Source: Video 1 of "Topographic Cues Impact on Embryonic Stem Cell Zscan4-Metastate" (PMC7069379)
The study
The authors culture mouse embryonic stem cells on gelatin-coated PDMS (silicone elastomer) that is either flat or patterned with nanoscale parallel grooves (ridge and groove width about 350 or 700 nm). They examine how the cells organise and whether they express Zscan4, a gene marking a transient high-potency state called the metastate.

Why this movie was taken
It is the flat, unpatterned control. The cells are the transgenic line ES Zscan_Em, in which Emerald green fluorescent protein reports Zscan4 expression, in medium with 1.5 µM retinoic acid. Single panel: transmitted light (bright field) in grey with the Emerald signal overlaid in green. Widefield microscope, 10× objective. Imaging started 1 h after seeding, at 2 frames per hour for a stated 72 h; the file has 130 frames, so its exact span is unsure. No clock is printed. The white bar is unlabelled; it is probably 100 µm, as in the matching figure.

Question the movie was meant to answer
How do the cells arrange themselves over time on a flat surface, and when and where does the green Zscan4 reporter signal appear?

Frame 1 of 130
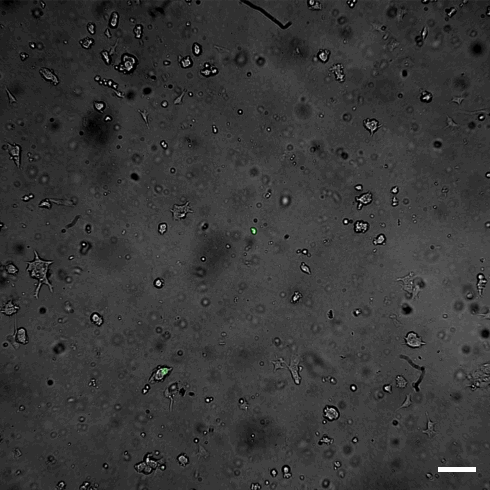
Mouse embryonic stem cells hold onto gelatin through integrins and onto one another through E-cadherin. In other ES cultures, the balance between these adhesions, plus division, decides whether they spread out or build compact, domed colonies. Zscan4 normally switches on in only a few percent of cells at a time, in transient bursts linked to telomere maintenance and genome stability, and retinoic acid at this dose raised the Emerald-positive fraction from about 5% to 14% by 72 h in another study (PMC4740454). Emerald reports this state, but with delay, since the protein must mature and can outlast promoter activity. With no grooves to guide them, these cells show the baseline for arrangement and reporter expression.

About an hour after seeding, the cells are attaching as scattered singles and small clumps, with most of the surface bare. Attachment is uneven: some cells are still round and refractile, while others have flattened into spindles or star shapes with pointed protrusions in various directions, so adhesion and actin-driven spreading have begun without an evident common axis. Emerald clearly marks two places, part of one small spindle-shaped clump and one isolated compact body, perhaps a rounded or dying cell; a third, very faint spot sits in a small round body at the edge of a clump near the lower border. That signal was probably made before plating. Many of the small dark or bright particles are likely debris or dead cells.

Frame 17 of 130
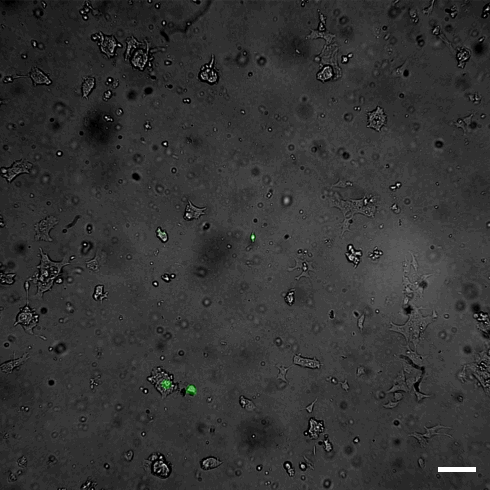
Over roughly eight hours, the cells move from attaching to spreading and making contacts, while many clumps stay compact. The rounded clump above the dark fibre stays compact at first, then elongates and flattens into a broad, many-pointed patch that reaches its neighbours. Integrin adhesion and actin-driven protrusion probably outcompete cell-cell cohesion here. Other clumps crawl, touch and separate again, so early contacts are reversible, and protrusions still share no common axis.

Emerald remains rare but dynamic. In the positive spindle-shaped clump, the signal brightens, stretches out beyond the clump's edge, then resolves into one positive area inside and a rounded positive cell beside it. This could be a cell leaving, or a division whose daughters inherited Emerald; mitosis was not resolved. A separate, previously dark small clump starts to glow after about six hours, consistent with recent Zscan4 promoter activation, while the faint spot at the edge of the lower clump is lost within two and a half hours. The isolated positive body now has fine processes, so it is more likely an attached living cell than the dying one I suggested.

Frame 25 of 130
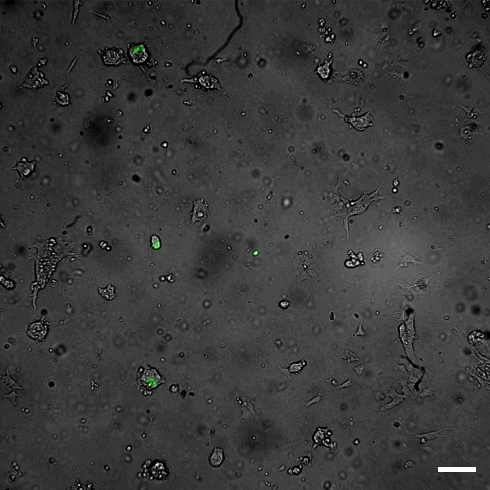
Zscan4 reporter activity is now appearing in a new place: a clump near the upper edge that was dark four hours ago gains a faint Emerald signal within the first hour, then brightens steadily while its ragged outline rounds up. Only part of the clump is positive and its immediate neighbour stays dark, so activation seems to be cell-by-cell, not colony-wide. The small clump that had just switched on also brightens, consistent with Emerald still accumulating.

The positive cell beside the older positive clump proves alive and motile: it spreads, elongates and crawls away, turns pointed, then rounds up against the clump's edge. Half an hour later it is gone, yet the clump's own Emerald has not increased. Detachment or lysis therefore fits better than rejoining, which should have carried its signal into the clump. The isolated positive body has lost its processes, so its health is uncertain again.

Elsewhere, some clumps contract while others stretch, still without a common axis, so adhesion and cohesion remain in flux.

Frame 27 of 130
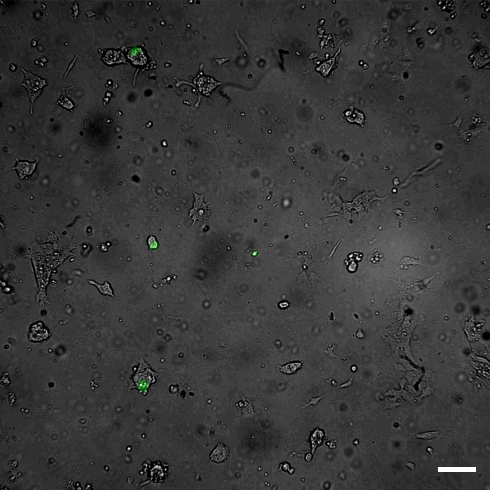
The cells keep switching between spreading and contraction within a single hour, so adhesion to gelatin and actomyosin tension are still being renegotiated. The clump above the dark fibre flattens into a thin sheet, and the large triangular patch broadens its tail into a fan. A compact clump near that patch stretches out one long process in the last half hour, while a spread clump across the field pulls its protrusion in and rounds up. At the left edge, a star-shaped cell rounds within half an hour and then looks smaller and longer; this could be mitotic rounding, but no division is resolved.

The partly Emerald-positive upper clump now touches its dark neighbour, a contact E-cadherin probably helps hold. At most a faint Emerald speck appears inside that neighbour, away from the contact, and no other new site clearly switches on. In the older positive clump, Emerald strengthens at one edge, consistent with reporter accumulating, although cells piling up could also concentrate the signal.

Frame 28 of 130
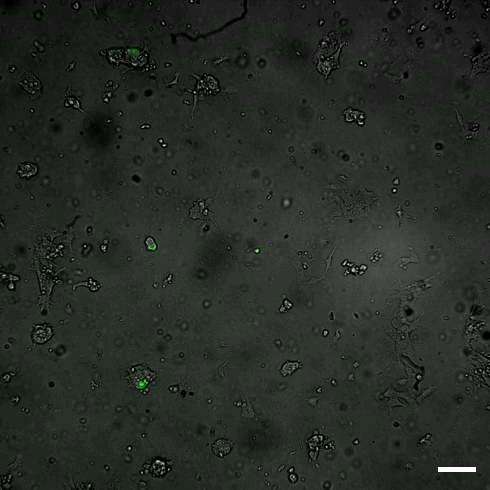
The cells keep remodelling in both directions, some flattening onto the gelatin and others pulling together. The large many-pointed patch on the sparse side relaxes from a taut, ridged shape into a broad, very thin sheet, as if adhesion and protrusion now outweigh contractile tension. Nearby, a spindle cell lengthens, while at the left a pointed cell and a tailed clump withdraw their processes and round up. There is still no common axis.

The upper Emerald-positive clump and its dark neighbour now form one elongated colony with no clear gap, so their contact has tightened, probably through E-cadherin-based compaction. Emerald stays mainly on one side, with only a faint speck on the other, so joining has not made the whole colony Zscan4-positive.

No new site switches on. Emerald looks weaker in the upper colony, the small clump and the isolated body, but the transmitted-light image darkened and the fluorescence background jumped in the same frame, as an abrupt change of imaging settings would do. This dimming is therefore no evidence that Zscan4 is shutting off, and brightness cannot be compared across this step. The older clump keeps a bright, compact positive area at its edge.

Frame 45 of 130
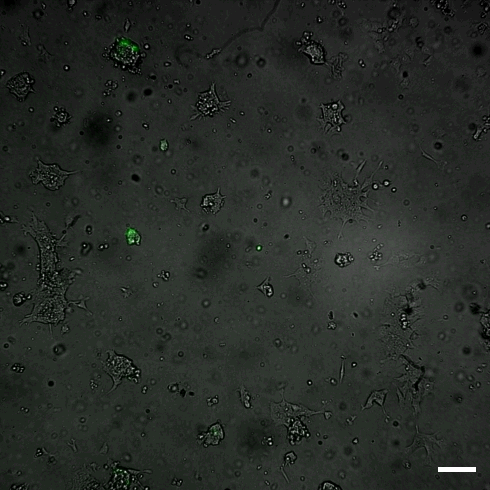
The Zscan4-reporter population is turning over: one site goes dark while others come on. Over about five hours, Emerald in the older clump shifts to its outer margin, fades and vanishes, though the clump survives. Promoter shutdown followed by Emerald degradation or dilution would fit a transient metastate, but the positive cells may instead have detached or died.

The small clump brightens and becomes lobed, suggesting continued reporter production and perhaps division. Above it, a single, weakly positive cell crawls in within the first two hours, meets a pair of small refractile bodies, stretches into a spindle and then rounds up. Two clumps near the lower edge become patchily positive from about the middle of the interval. These separate onsets suggest local, cell-by-cell activation. The upper colony compacts into a rounder mass with Emerald still on one side, where its positive area nearly triples.

Colonies also grow by fusion: a rounded clump crawls into the large triangular patch and spreads into its base, and a flattened sheet migrates up against a compact clump. No common axis emerges.

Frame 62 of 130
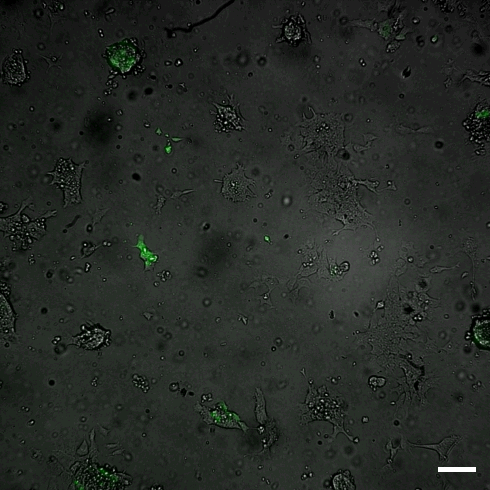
The Zscan4-reporter population expands over these eight or so hours, both within colonies and at new sites. Emerald, confined to one side of the upper colony, now covers most of it, so more cells have probably activated the promoter, though division or mixing of positive cells could contribute. A partly positive clump near the lower edge brightens as it elongates. Faint Emerald also begins in spread cells at the upper right, in a flattening clump near the centre and, as a mere speck, in a spiky clump above that one, so activation is not restricted to domed colonies. Two domed colonies enter the field at the right edge already partly positive, so their onset was not seen.

The bright small clump spreads, crawls and contracts while staying positive. The single positive cell above it stretches and resolves into two rounded bodies, then within another half hour into at least four Emerald-bearing pieces. A division may have begun this, but so many small pieces favour fragmentation. The isolated positive body shifts and becomes pointed, again favouring a living cell.

Colony fusion proves reversible: the large triangular patch stretches, then separates into two colonies. On the sparse side, a star-shaped clump flattens into its neighbour, forming a thin sheet, probably adhesion-driven. Spreading still follows no common axis.

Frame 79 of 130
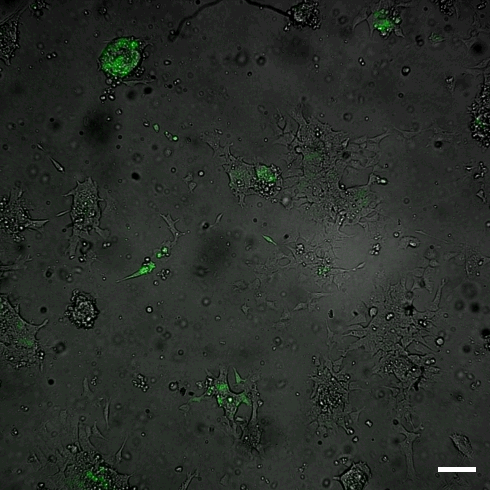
Zscan4-reporter activity continues to spread over about eight and a half hours, in both domed and flat colonies. A spiky clump near the centre, with only a speck of Emerald before, turns clearly positive within about three hours and then crawls against its flatter neighbour. That neighbour was already faintly positive and also brightens before they touch, so this contact triggered neither. The upper colony enlarges and brightens, consistent with growth and continued reporter production, while the upper-right clump strengthens and faint patches emerge in broad sheets.

Emerald-positive cells also behave differently from one another. The small bright clump spreads, then sheds rounded positive cells and tapers into a spindle. Among the pieces above it, the brightest rounds up and abruptly loses its signal, leaving a faint remnant; lysis fits better than gradual promoter shutdown and supports fragmentation or death there. The isolated positive body repeatedly elongates, so it is almost certainly a living cell. The positive colony at the lower right edge probably moved out of view.

The lower positive clump spreads into its spindle-shaped neighbour, still without a common axis.

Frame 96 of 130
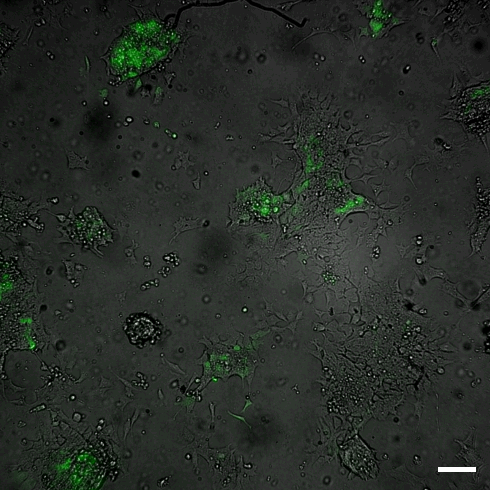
Zscan4-reporter activity broadens over about eight and a half hours while one positive group is lost, probably by death. The small bright clump withdraws its spindle tail within about an hour and breaks into rounded bodies; Emerald falls in steps to one bright spot, which then disappears within half an hour, leaving almost unlabelled refractile remnants. Thus the shedding I described earlier was probably early breakdown, and lost Emerald here need not mean promoter shutdown. The pieces above it stay nearly fixed, favouring dead remnants over daughters.

Emerald strengthens in distinct patches of the broad sheet and left-edge colony, consistent with local activation or inheritance through division. The central pair contracts into one mass, then bridges to the sheet, but the sheet's patches brighten before that bridge is clear. The upper colony enlarges while positive cells appear around its margin, and positive spindle cells leave the lower clump, so reporter-positive cells can migrate. The isolated positive cell flattens and looks dimmer, perhaps because it has thinned. A compact clump travels roughly 150 µm yet stays dark, so doming alone does not ensure Zscan4 expression.

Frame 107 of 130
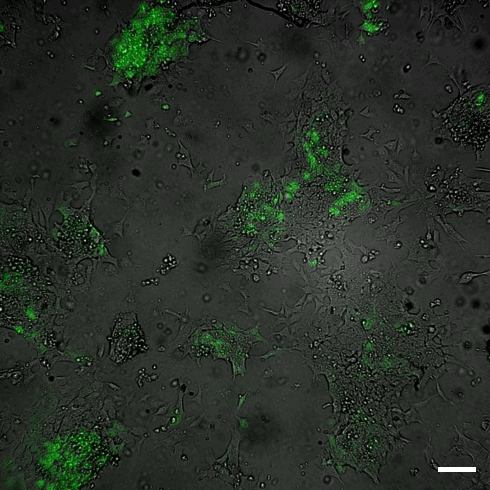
Zscan4-reporter activity keeps broadening over about five and a half hours, its total positive area roughly doubling as several compact colonies spread. The broad lower sheet, nearly dark before, gains scattered Emerald-positive cells mostly in the second half. The compact clump below it flattens into it, and faint Emerald later appears there too. The left clump also spreads before its margin brightens. Flattening therefore does not prevent reporter expression, though this order does not show that it causes it.

The central domed mass relaxes within hours into the neighbouring sheet, its Emerald resolving into separate cells, so its earlier contraction was temporary. Weaker tension or stronger gelatin adhesion probably contributes. The upper and lower-left colonies strengthen over wider areas, consistent with more cells activating the promoter, division or continued reporter accumulation.

A speckled central cluster fades while nearby cells brighten, so this is not a general dimming; promoter shutdown or loss of dying cells could explain it. The dark travelling dome begins to flatten too, and in the last two hours small Emerald patches come on inside it, toward one side, while most of it stays dark. No common axis emerges.

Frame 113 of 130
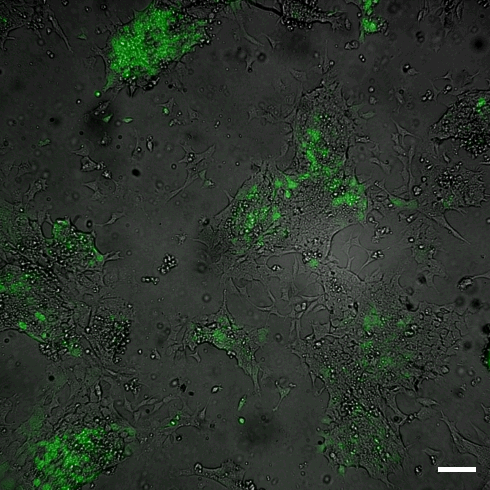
The colonies on the left are knitting together over about three hours, as adhesion and contractile tension act at once. The compact clump between the left-edge and middle lower colonies flattens from its left side after about an hour and a half, sending a thin sheet toward the left-edge colony until they meet. A flat Emerald-positive cell in the gap shortens and joins that colony's margin. Meanwhile the left clump merges more broadly with it, and their free edges become smooth and curved. The middle lower colony likewise stretches between pointed anchors with a concave edge. Such arcs suggest actomyosin pulling between adhesions, though myosin is not labelled.

Zscan4-reporter activity keeps expanding, its positive area rising by more than a third. The gain is steepest in the lower sheet, which nearly triples, and in the clump fused to it, which roughly quadruples, both from low starts. Emerald also fills more of the upper colony as its ragged side tightens, so cell packing may add to promoter activity there. A flat, dim positive cell below the middle colony rounds and brightens, probably by concentrating existing Emerald; whether it is dividing or dying is unclear. Positive and dark cells still mix within joined colonies, without a common axis.

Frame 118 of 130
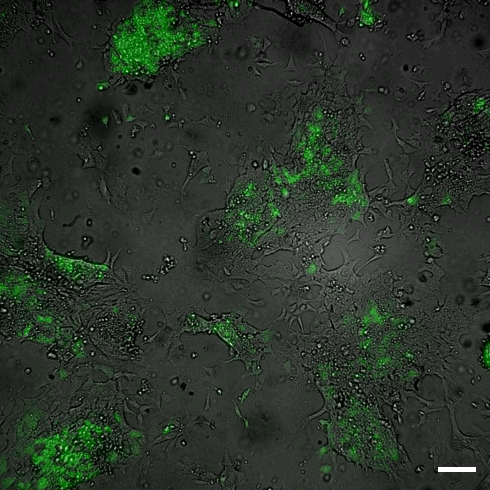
Contractile tension now dominates at several colony margins, while Emerald goes on spreading. The Emerald-positive lobe of the left colony is drawn inward over the first hour or so, then flattens more slowly into a wedge with a taut edge. Its Emerald is concentrated along that edge, so cell packing may explain part of the brightening there. The upper colony also withdraws its lower tail, leaving a small positive cluster outside. The middle lower colony loses its upper point after about 90 minutes and shortens its lower tail, becoming a concave bridge. Actomyosin shortening as adhesions release probably drives these changes.

Adhesive spreading continues beside this: the compact clump between those colonies loosens into its surrounding sheet, staying mostly dark.

Reporter-positive area rises by about a third in these two and a half hours. It roughly triples in the clump fused to the lower sheet and nearly doubles in the sheet itself and the left-edge colony, so packing at taut edges cannot be the whole cause; new activation, continued accumulation and division all remain possible. A positive cell beside the central sheet shortens and brightens, probably by concentrating existing Emerald. Below the middle colony, a rounded positive cell apparently re-extends as a spindle, favouring survival over death. A strongly positive mass grows at the right edge, perhaps moving into view. No common axis emerges.

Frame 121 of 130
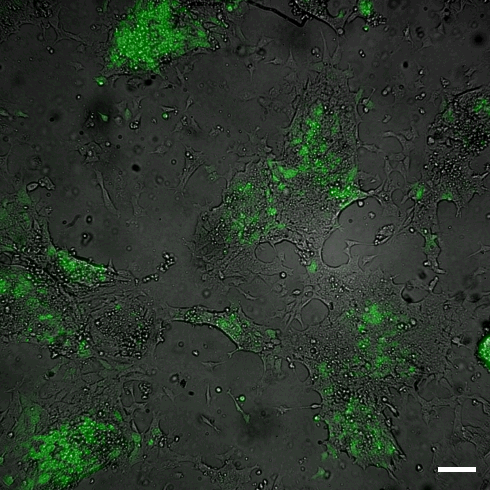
Actomyosin tension now reshapes even the broad central sheets, much as it did the left colonies. Between the central and lower sheets, a thin cell bridge first encloses a small round gap. Within about an hour the bridge narrows and breaks, and the gap opens into the larger bare area. The sheet edge then smooths into continuous concave arcs, while its Emerald-positive corner is pulled to a point toward the right-hand colony. Nearby gaps also round up. Cells probably pull between the remaining adhesions, as if the edge carried a contractile actin cable, although actin is not labelled.

The middle lower colony gradually re-extends toward the left clump, its underside now a smooth arc, so its earlier shortening was reversible.

Emerald keeps its overall pattern but goes on strengthening unevenly: in an hour and a half the positive area grows by about a third in the lower sheet and the clump fused to it, while the upper colony hardly changes. A small positive clump on the right mainly stretches. Below the middle colony, the positive spindle pair resolves into one rounded body and one slim cell, so survival of both is uncertain. The strongly positive mass comes further into view. No common axis emerges.

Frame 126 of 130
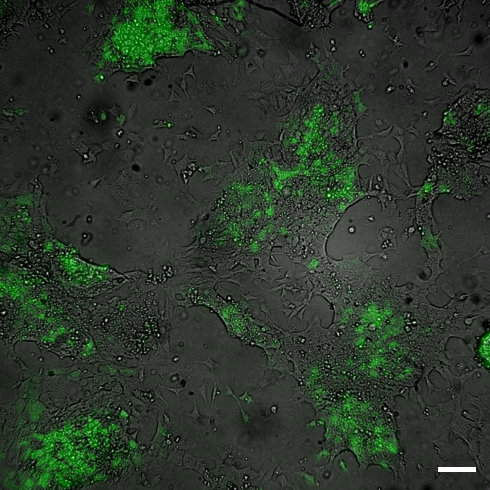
Cohesion and contraction keep joining the colonies over about two and a half hours. The middle lower colony lets go of its lower anchor within the first hour and withdraws its tail from the left clump, reversing its recent extension. It then lies diagonally, broadly continuous with the lower sheet and with a smooth concave edge, as if tension were redistributed once adhesions released. The left colony's taut margin meanwhile lengthens toward the central sheet, where stretched cells appear to bridge the gap.

Contraction does not open every gap. The large one beside the central sheet becomes a smooth oval, but the small one beneath that sheet shrinks as thin, pointed cells spread across it, probably by actin-driven protrusion.

Emerald stays patchy but still expands: positive area rises by about a fifth overall and by roughly half in the lower sheet and the clump fused to it, while the upper colony has nearly levelled off. Such local growth fits continued promoter activity or division better than a general brightening. Below the middle colony, the rounded positive cell quickly re-extends processes, so it survived its rounding. No common axis emerges.

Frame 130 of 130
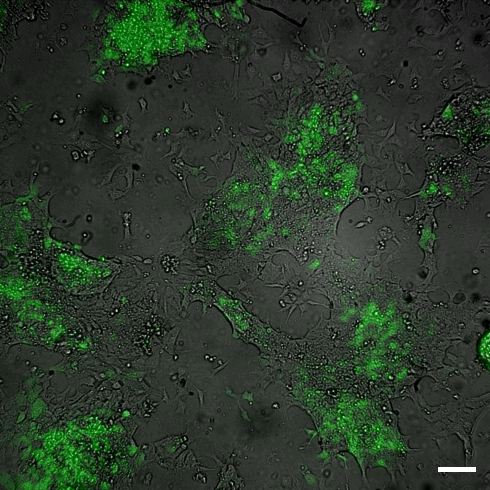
The cells end the movie still remodelling: a cohesive network under tension, with Emerald in growing patches. Over these two hours, the thin cells crossing the small gap beneath the central sheet draw into a star-shaped cluster with rounded cells at its centre, and the gap reopens between smooth arcs. The filling I described earlier was therefore temporary; contraction probably overtook protrusion. The large gap instead loses ground as the sheet spreads thinly into its lower left side. The left colony's Emerald-positive wedge withdraws its tip. Beside it, the refractile remnants of the positive clump that broke up earlier, fixed in place for hours, are gathered into a round cluster and shifted, probably dragged by the living cells now spreading around them. The right-hand colony pulls apart from the clump below it.

Emerald is still increasing, by nearly a fifth in positive area, most in the clump fused to the lower sheet, and the dim spindle pair below the middle colony persists. Over the whole movie, reporter expression rose from two clear spots to much of several domed and flat colonies, while other cells stayed dark. Activation, division and Emerald's persistence could all contribute. Without grooves, cells aligned only locally along bridges and taut edges, never along a shared axis.

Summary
Mouse ES cells on flat gelatin-coated PDMS balance adhesion to the substrate against cell-cell cohesion and contraction, while a subset expresses the Zscan4 reporter. Times are hours from imaging start at two frames per hour. At 0 h, scattered singles and clumps are attaching, and Emerald clearly marks two spots. By about 13 h (frame 28) the cells have spread, crawled and made reversible contacts, and a few clumps are partly positive; imaging settings changed at this frame, so brightness cannot be compared across it. Between about 22 and 39 h (frames 45-79), Emerald comes to cover most of the upper colony and appears in separate domed and flat colonies, while some positive cells lose signal or break up. By about 58 h (frame 118) colonies have grown and fused into sheets, and about 8% of the field is positive. Until 64.5 h (frame 130) margins form concave arcs, probably under actomyosin tension, gaps open and close, and the positive area still climbs to about 13%. Division probably contributes to growth but was never resolved.

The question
The movie answers the arrangement question clearly. Cells go from scattered clumps to irregular, joined colonies and sheets; they align locally along bridges and taut edges but share no common axis (frames 1, 28, 79, 118, 130).

It answers the reporter question partly. Emerald starts in two clear spots, appears at separate sites by frames 25-45, and expands from frame 62 to the end without a plateau: positive area doubles between frames 96 and 107 and triples again by frame 130. The upper colony levels off late while the lower sheet and the clump fused to it rise steeply, so this is not a general brightening. Patches lie within both domed and flat colonies, with dark cells beside positive ones. Two positive colonies simply moved into view. Single cells cannot be followed in crowded colonies, so activation, inheritance, cell packing and Emerald persistence remain mixed. Retinoic acid at this dose raised the positive fraction to about 14% of cells at 72 h elsewhere (PMC4740454), but area here is not a cell count. Flat substrate alone cannot show what grooves change.

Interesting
1. The upper colony stays positive for about 55 h, from a small patch near frame 19 to a broad area at frame 130. This could mean repeated activation, a prolonged state under retinoic acid, or stable Emerald. The persistence is clear, its cause is not. A destabilised reporter with a nuclear marker for tracking, plus Zscan4 antibody staining, would test this.

2. A bright clump sheds rounded pieces (frame 79), then leaves almost dark refractile remnants by frame 96 that later cells gather up (frame 130). Death is the likely reading, so lost Emerald need not mean exit from the metastate; a positive cell that vanishes between frames 24 and 25 is another possible case. Whether positive cells die more often is unknown; a live death dye and lineage tracking, comparing positive with dark cells, would tell.

3. Late colony edges form smooth arcs, and a gap opens after a bridge breaks (frames 118-121). Supracellular tension is probable, but a link to Zscan4 is only a guess. Laser cutting, traction force measurements or blebbistatin, followed by reporter imaging, could test both.

